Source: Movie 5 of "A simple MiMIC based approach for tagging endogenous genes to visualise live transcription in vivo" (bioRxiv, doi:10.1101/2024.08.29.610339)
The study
The authors make Drosophila stocks for inserting MS2 or PP7 RNA stem loops into endogenous genes that carry a MiMIC transposon, using crosses. Fluorescent coat proteins bind the loops in newly made RNA, so an active transcription site should appear as a bright spot in a nucleus.

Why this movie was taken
To test the approach on an X-chromosome gene for a long non-coding RNA, roX1, involved in dosage compensation in males. 24xPP7 loops were inserted at MiMIC Mi01457; males with this insertion were crossed to females that load the embryo with HisBFP and 2xPCP2xmCherry. A living embryo is filmed around nuclear cycle 14 by spinning disk confocal. Left: PCP-mCherry (magenta), which binds PP7 loops but is also present unbound. Right: merge with HisBFP (blue, nuclei). The clock runs from 00m00s to 29m32s, about 28 s per frame; the bar above it lengthens with time and is not a scale. The scale bar is at lower right, probably 20 µm (stated for the matching figure). The embryo region is not stated.

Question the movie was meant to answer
Is roX1 transcription detectable in these nuclei, and if so, where and when?

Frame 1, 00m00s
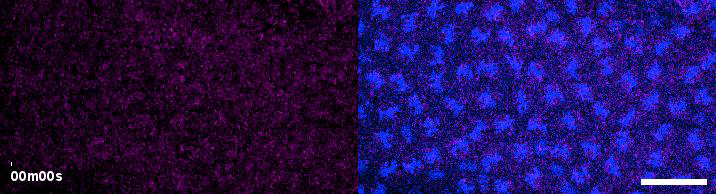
This is a syncytial fly embryo: nuclei share one cytoplasm beneath the surface and divide almost in step, with transcription confined to the interphases between mitoses. The mother supplies HisBFP, which marks chromatin, and PCP-mCherry, which binds PP7 loops in RNA. If roX1 is transcribed, nascent loop-bearing transcripts should gather PCP into a spot at the gene.

In males, roX RNAs work with MSL proteins to raise X-linked gene output. Yet a father passes his X only to daughters, so an embryo carrying this tagged allele should be female, with one tagged copy per nucleus; sons would stay spotless. Earlier work found that roX1 switches on around the blastoderm in both sexes, apparently without MSL, and that females lose the RNA midway through embryogenesis (PMC3305356). A signal here would therefore report roX1 transcription but not dosage compensation itself.

The nuclei now appear to be in mitosis: HisBFP is packed into small, ragged, sometimes bar-like clumps rather than round interphase nuclei. Their wide spacing, about 9 µm if the bar is 20 µm, suggests the division ending cycle 13. PCP-mCherry is grainy and diffuse, only slightly richer around the chromatin, probably because soluble protein collects in the spindle region; no convincing spot stands out. Condensed chromosomes are normally transcriptionally quiet, so this silence says nothing yet about roX1; the coming interphase is the test.

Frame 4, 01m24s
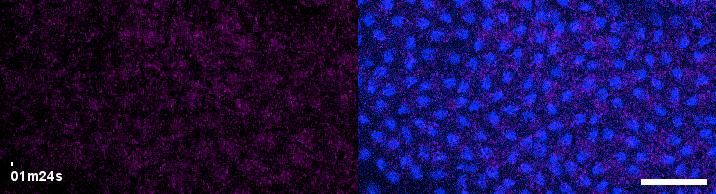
The nuclei complete anaphase, turning one layer of mitotic nuclei into about twice as many daughters. HisBFP masses first become fuller and rounder without shrinking, as metaphase plates facing the surface would, then by 00m56s many stretch or split into pairs. Now small, compact clumps fill the field at closer spacing, about 6.7 µm instead of 9 µm, each about half the size of its parent. This confirms the mitosis and fits entry into cycle 14.

Division is not perfectly synchronous. At 00m56s, chromatin toward one side had already separated while some masses on the other were still single, and nearly all caught up within about 28 s; one elongated mass stays single among its divided neighbours. The order suggests a mitotic wave, which other work describes crossing fly embryos at each division (PMC3813724); Cdk1 activity waves are thought to coordinate the timing. Underneath, APC/C activation probably led to cohesin cleavage, letting the spindles pull sister chromatids apart.

If the embryo carries the allele, each daughter should inherit one tagged roX1 copy. PCP-mCherry remains diffuse with no persistent spot, as expected while the daughter chromatin is still compact, so roX1 remains untested.

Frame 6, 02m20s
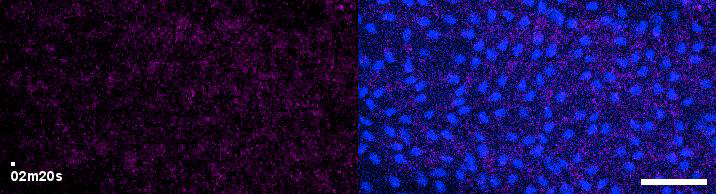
The daughter nuclei are completing mitosis, probably in late anaphase to telophase, and have not yet rebuilt open interphase nuclei. Their HisBFP masses become tighter, smoother ovals by 01m52s and then barely change, with no further doubling. In other animal cells, chromatin is most compact around late anaphase, which could explain the tightening, though daughters settling into the focal plane would look similar. The sets also drift apart slightly, probably pushed by the remaining spindle microtubules and neighbouring asters. One elongated mass still has not separated, perhaps a failed division or sisters stacked in depth.

Underneath, falling Cdk1 activity and phosphatases should be letting nuclear envelopes reform, after which protein import swells the nuclei and decondenses the chromatin. That swelling has not visibly begun.

PCP-mCherry no longer gathers around the chromatin; if anything it is weaker over the compact masses than between them, as expected if densely packed chromatin leaves little room for soluble protein. No roX1 site is detectable; polymerase probably still has to reload and transcribe the loops before a spot could form.

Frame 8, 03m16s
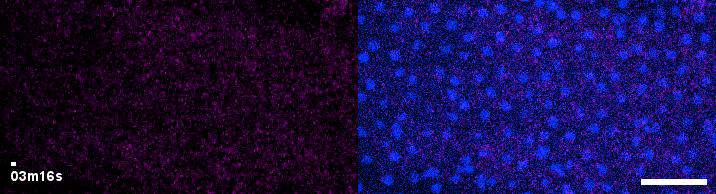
The daughter nuclei are leaving mitosis and beginning early cycle 14 interphase. Their HisBFP masses were tilted ovals at 02m20s, are mostly rounder by 02m48s, and are paler and softer-edged by 03m16s. Rounding fits nuclear envelopes sealing around the chromosomes, and paling fits chromatin starting to loosen as import resumes. However, the nuclei have not clearly enlarged and some fade more than others, so sinking below the focal plane could explain part of the dimming.

Close sister pairs have also become harder to pick out, and the nuclei are more evenly spaced. In other work on fly embryos, microtubule asters and actin help space the nuclei after division; the same is probably happening here as the spindles come apart.

PCP-mCherry has gone from coarse patches to a more even grain, perhaps as the cytoplasm reorganises after mitosis, with still no persistent spot in any nucleus. roX1 is therefore undetected, but the nuclei have only just become capable of transcribing it.

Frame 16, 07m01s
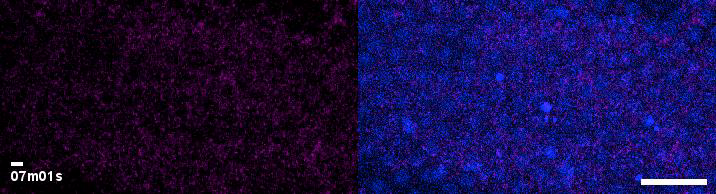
Most nuclei appear to be decondensing their chromatin as cycle 14 interphase gets underway. HisBFP contrast falls by about half across the layer between 03m16s and 04m41s, leaving faint discs that widen only slightly by 07m01s. Nuclear import probably swells the nuclei, spreading a fixed amount of histone through a larger volume. A shift in focal depth could add to the fading, although the PCP-mCherry haze keeps much the same pattern.

A few nuclei do not follow. One bright clump is the elongated mass that had stayed single while its neighbours separated. Another forms from two adjacent nuclei that draw together after 03m16s and become a bright double body by 04m13s. These look like products of faulty divisions that stayed condensed. In other fly embryos, nuclei after mitotic failure trigger a DNA-damage response and are expelled from the surface layer (PMC13197460); that may be happening here. More compact bodies newly appear by 05m09s, one with small fragments beside it by 06m33s. Their sudden arrival suggests movement into this plane, and they could be damaged nuclei or yolk nuclei.

PCP-mCherry still forms no persistent nuclear spot. About six minutes after anaphase, some early genes are already active in other work, so this silence starts to be informative, but roX1 may simply start later or be too weak to detect.

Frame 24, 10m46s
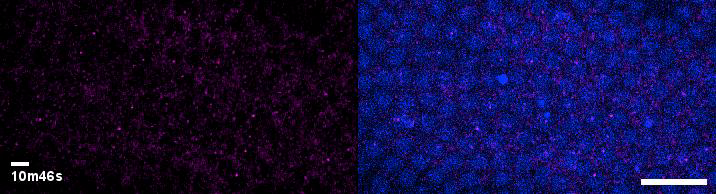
RoX1 transcription is probably now becoming detectable. By 10m46s, PCP-mCherry gathers into about ten small, sharp spots scattered across the layer, most of them on or at the edge of HisBFP nuclei, where only one or two doubtful ones stood out at 09m22s to 10m18s. That is what several polymerases carrying PP7 loops along one gene should look like. If the spots persist in the same nuclei, this is a daughter embryo with the paternal X.

The nuclei have meanwhile become clear, round, regularly packed discs that exclude PCP: the haze now forms a honeycomb between them. Free coat protein is therefore mostly cytoplasmic and the nuclear envelopes are closed to it, which makes a spot inside a dark nucleus harder to mistake for background. The wider discs also support cycle 14 swelling and decondensation.

Onset comes nine to ten minutes after anaphase, and most nuclei still lack a spot. They may be switching on at different times, or their sites may be too weak or out of focus. A focal shift is unlikely to explain the sudden appearance, because the HisBFP discs keep the same size and contrast through it. One compact body shrinks and fades after 09m22s while another stays bright, so the fading one is probably leaving this plane.

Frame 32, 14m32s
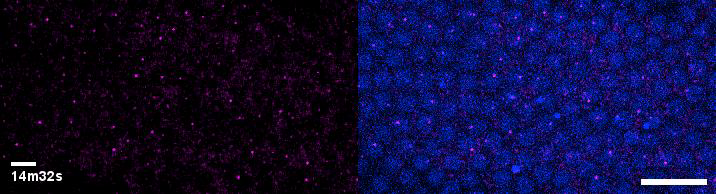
RoX1 is now being transcribed in many nuclei, and the tentative onset at 10m46s is confirmed. PCP-mCherry spots rise from about ten to a few dozen by 12m11s to 13m07s, then stay widespread, with no obvious regional pattern. At any one moment roughly a quarter to a third of nuclei show a spot, but about two-thirds have shown one by 14m32s and nearly half in three or more frames. Within a nucleus the spot usually moves less than 1 µm between frames, as a gene anchored in a nucleus should and drifting coat protein should not. More than eight in ten spots fall on nuclei, almost always one each, matching a single paternal tagged X and so a female embryo.

The steep rise suggests that most nuclei switch on within about three to four minutes of one another, probably as polymerases fill the gene and nascent loops accumulate. A weaker PCP haze may also make spots easier to see.

Individual sites fluctuate: some nearly vanish, then brighten again at the same place within a minute or two. Bursty initiation could do this, but so could a site moving slightly out of focus. Nuclei without spots are therefore not necessarily silent.

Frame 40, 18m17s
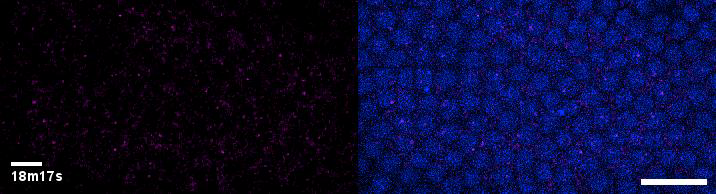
The roX1 signal weakens after its early peak without disappearing. PCP-mCherry spots stay widespread to about 15m00s, then fall steeply after 15m56s, leaving few and mostly faint ones by 18m17s. One nucleus near the centre shows that a site can persist while its output varies: its spot is moderate at 14m32s, almost gone at 15m28s, bright at 15m56s to 16m24s, weak at 16m52s to 17m20s, bright again at 17m48s, and faint at 18m17s. That fits uneven polymerase loading on one gene, though a small movement in depth could add to it.

Whether transcription itself is falling is less clear. The PCP haze has dimmed steadily since before the first spot, and the brightest spots now fade roughly in step with it, so bleaching or loss of free coat protein could account for much of the decline. The HisBFP nuclei stay clear and regular, but most compact bodies fade by 17m48s, suggesting that they sank or that the imaged depth changed. In cycle 14, nuclei also elongate inward and telomeres usually lie toward the yolk. roX1 lies toward the X chromosome's telomere-bearing tip, so its sites could be leaving the imaged depth while chromatin remains in view.

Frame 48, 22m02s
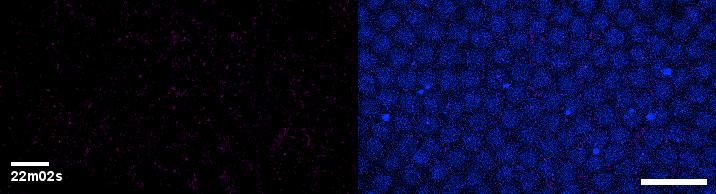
The roX1 signal keeps fading and is near the detection limit by 22m02s. A few PCP-mCherry spots still stand out on nuclei at 19m41s to 20m37s, so some sites probably remain active, but by 21m33s few rise above the grain. Polymerases may now be loading less often. The coat-protein haze dims as well, however, so bleaching, fewer free coat proteins or sites lying deeper could give the same loss; the movie cannot yet show that roX1 switches off.

The nuclei remain round, regularly packed and uncondensed about 21 minutes after anaphase. That outlasts a typical cycle 13 interphase, strengthening the cycle 14 assignment. In other embryos, loss of Cdc25 activity causes this pause while membranes enclose the nuclei.

Compact HisBFP bodies return one after another from 18m45s, reaching about eight, some in gaps between nuclei. The earlier fading was therefore not a lasting clearance. Damaged nuclei or chromatin fragments are probably moving through the imaged depth, or that depth is shifting; neighbouring nuclei show no condensation.

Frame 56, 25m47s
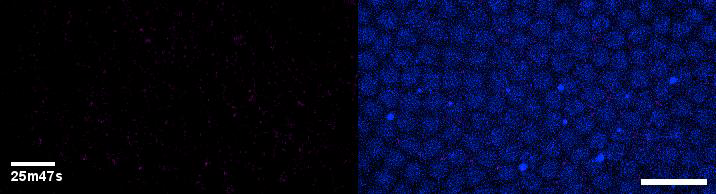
RoX1 transcription is now close to undetectable. A few faint PCP-mCherry points flicker at 22m30s and again at 25m47s, but most do not hold their place. Two diffuse patches do recur from 22m02s to 25m47s, one in the upper part of the layer and one low on the opposite side from the clock, but they lie mainly in the cytoplasm between nuclei and are too broad to be transcription sites. The surrounding coat-protein haze has dimmed too, so lower initiation, bleaching, less free PCP and deeper sites all remain possible.

About 25 minutes after anaphase, the nuclei stay uncondensed and regularly packed, as expected if Cdk1 remains low during the cycle 14 pause. Cellularisation is probably underway, but no membrane is labelled.

Compact HisBFP bodies keep accumulating, to roughly a dozen. One new body is present by 22m58s and a larger one arrives by 23m54s; both then hold their places among the nuclei. Another near the centre-left appears by 23m54s to 24m22s but is fading again by 25m47s. Arrival already compact, without a neighbouring nucleus visibly collapsing, favours entry from another depth. Whether they are damaged nuclei, fragments or yolk nuclei is unresolved.

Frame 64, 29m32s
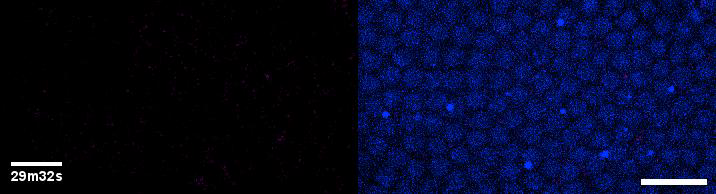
RoX1 transcription does not visibly recover. The few faint PCP-mCherry points change places between frames, and none persists as a convincing site; the only lasting signal is a weak honeycomb with diffuse patches between the nuclei, so the remaining coat protein is cytoplasmic. Because this haze is now very dim, weak transcription could go unseen, so this is loss of detection rather than proof that roX1 is off. Overall, the movie shows roX1 active in most nuclei at some point from about 11 minutes, strongest around 12 to 16 minutes, then fading, with no clear regional pattern.

The nuclei remain regularly packed and uncondensed about 28 minutes after anaphase, as expected in the long cycle 14 pause.

The compact HisBFP bodies still come and go. One arrives in the upper part of the layer by 27m11s and stays. One near the centre-left is lost at 26m15s and back, bright, by 26m43s. Another, low in the layer, shrinks at 26m15s, is gone from 26m43s to 27m11s, and is bright again by 28m07s, while a close neighbour stays bright throughout. That favours individual bodies bobbing in depth, perhaps carried by cytoplasmic movement, over a focal shift alone. Their identity remains unresolved.

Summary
The fly embryo's nuclei share one cytoplasm and transcribe mainly between mitoses. HisBFP marks their chromatin, and maternal PCP-mCherry should gather into a spot where polymerases make PP7-tagged roX1 RNA. At 00m00s the chromatin was condensed. Sister chromatids separated by about 00m56s to 01m24s, slightly earlier on one side, roughly doubling the nuclei, though one mass stayed single. By 03m16s the daughters were rounding and paling, and by 10m46s they were broad, regularly packed discs that excluded free PCP, consistent with decondensation and closed nuclear envelopes. They stayed uncondensed to 29m32s, which supports cycle 14, when loss of Cdc25 activity is known to pause the cell cycle (PMC7162543).

About ten PCP spots appeared by 10m46s, nine to ten minutes after anaphase. They rose to a few dozen by 12m11s to 13m07s, fell steeply after 15m56s, and neared the detection limit by 22m02s. The delay probably combines genome reopening, polymerase loading and accumulation of loops. The coat-protein haze had dimmed from the start, and the spots faded roughly in step with it, so the fall in transcription is uncertain.

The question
Partly. roX1 transcription is detectable: spots emerge at 10m46s and are widespread from 12m11s to about 15m00s. Roughly a quarter to a third of nuclei show one at any moment then, and about three-quarters of the nuclei followed show one at some time up to 18m17s. More than eight in ten spots at the peak lie on nuclei, almost always one each, matching one paternal tagged X, and they hold their place within the nucleus. They are scattered across the layer without an obvious regional pattern, but the embryo region is unknown. None was convincing in mitosis or the first minutes of interphase.

Onset is reasonably clear, within the limits of detection, because the nuclei kept the same size and contrast through it. The end is not: at 22m02s and 29m32s, bleaching, less free PCP, deeper sites or lower transcription could explain the loss. Without an untagged control here, spot identity rests on position, persistence and number.

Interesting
1. *roX1 may be active in a daughter.* Fathers pass their X to daughters, so this embryo is probably female, and the signal would be the early roX1 burst, which earlier work describes in both sexes and suggests is independent of MSL (PMC3305356). I am fairly confident of the sex, given the cross. Sexing filmed embryos, and comparing sons and daughters of tagged mothers, would test whether timing or strength differs.

2. *roX1 may fire in bursts, perhaps within a brief pulse.* One central site was bright at 15m56s to 16m24s, weak at 16m52s to 17m20s, and bright again at 17m48s. Moderate confidence in fluctuation, low in shutdown: the haze dims too, and telomere-side genes usually lie deeper as cycle 14 nuclei elongate. Full-depth stacks, a bleaching control and a second, constantly active PP7 gene would separate these.

3. *Some compact HisBFP bodies begin as faulty divisions.* One was chromatin that stayed single while its neighbours separated; another formed when two neighbouring nuclei drew together by 04m13s. In other embryos, nuclei that fail mitosis are expelled after DNA damage (PMC13197460), so these are probably damaged nuclei. The later bodies, roughly a dozen, come and go one by one and remain unidentified. Deep stacks with envelope and DNA-damage markers, plus embryos with less laser exposure or without HisBFP, would help.

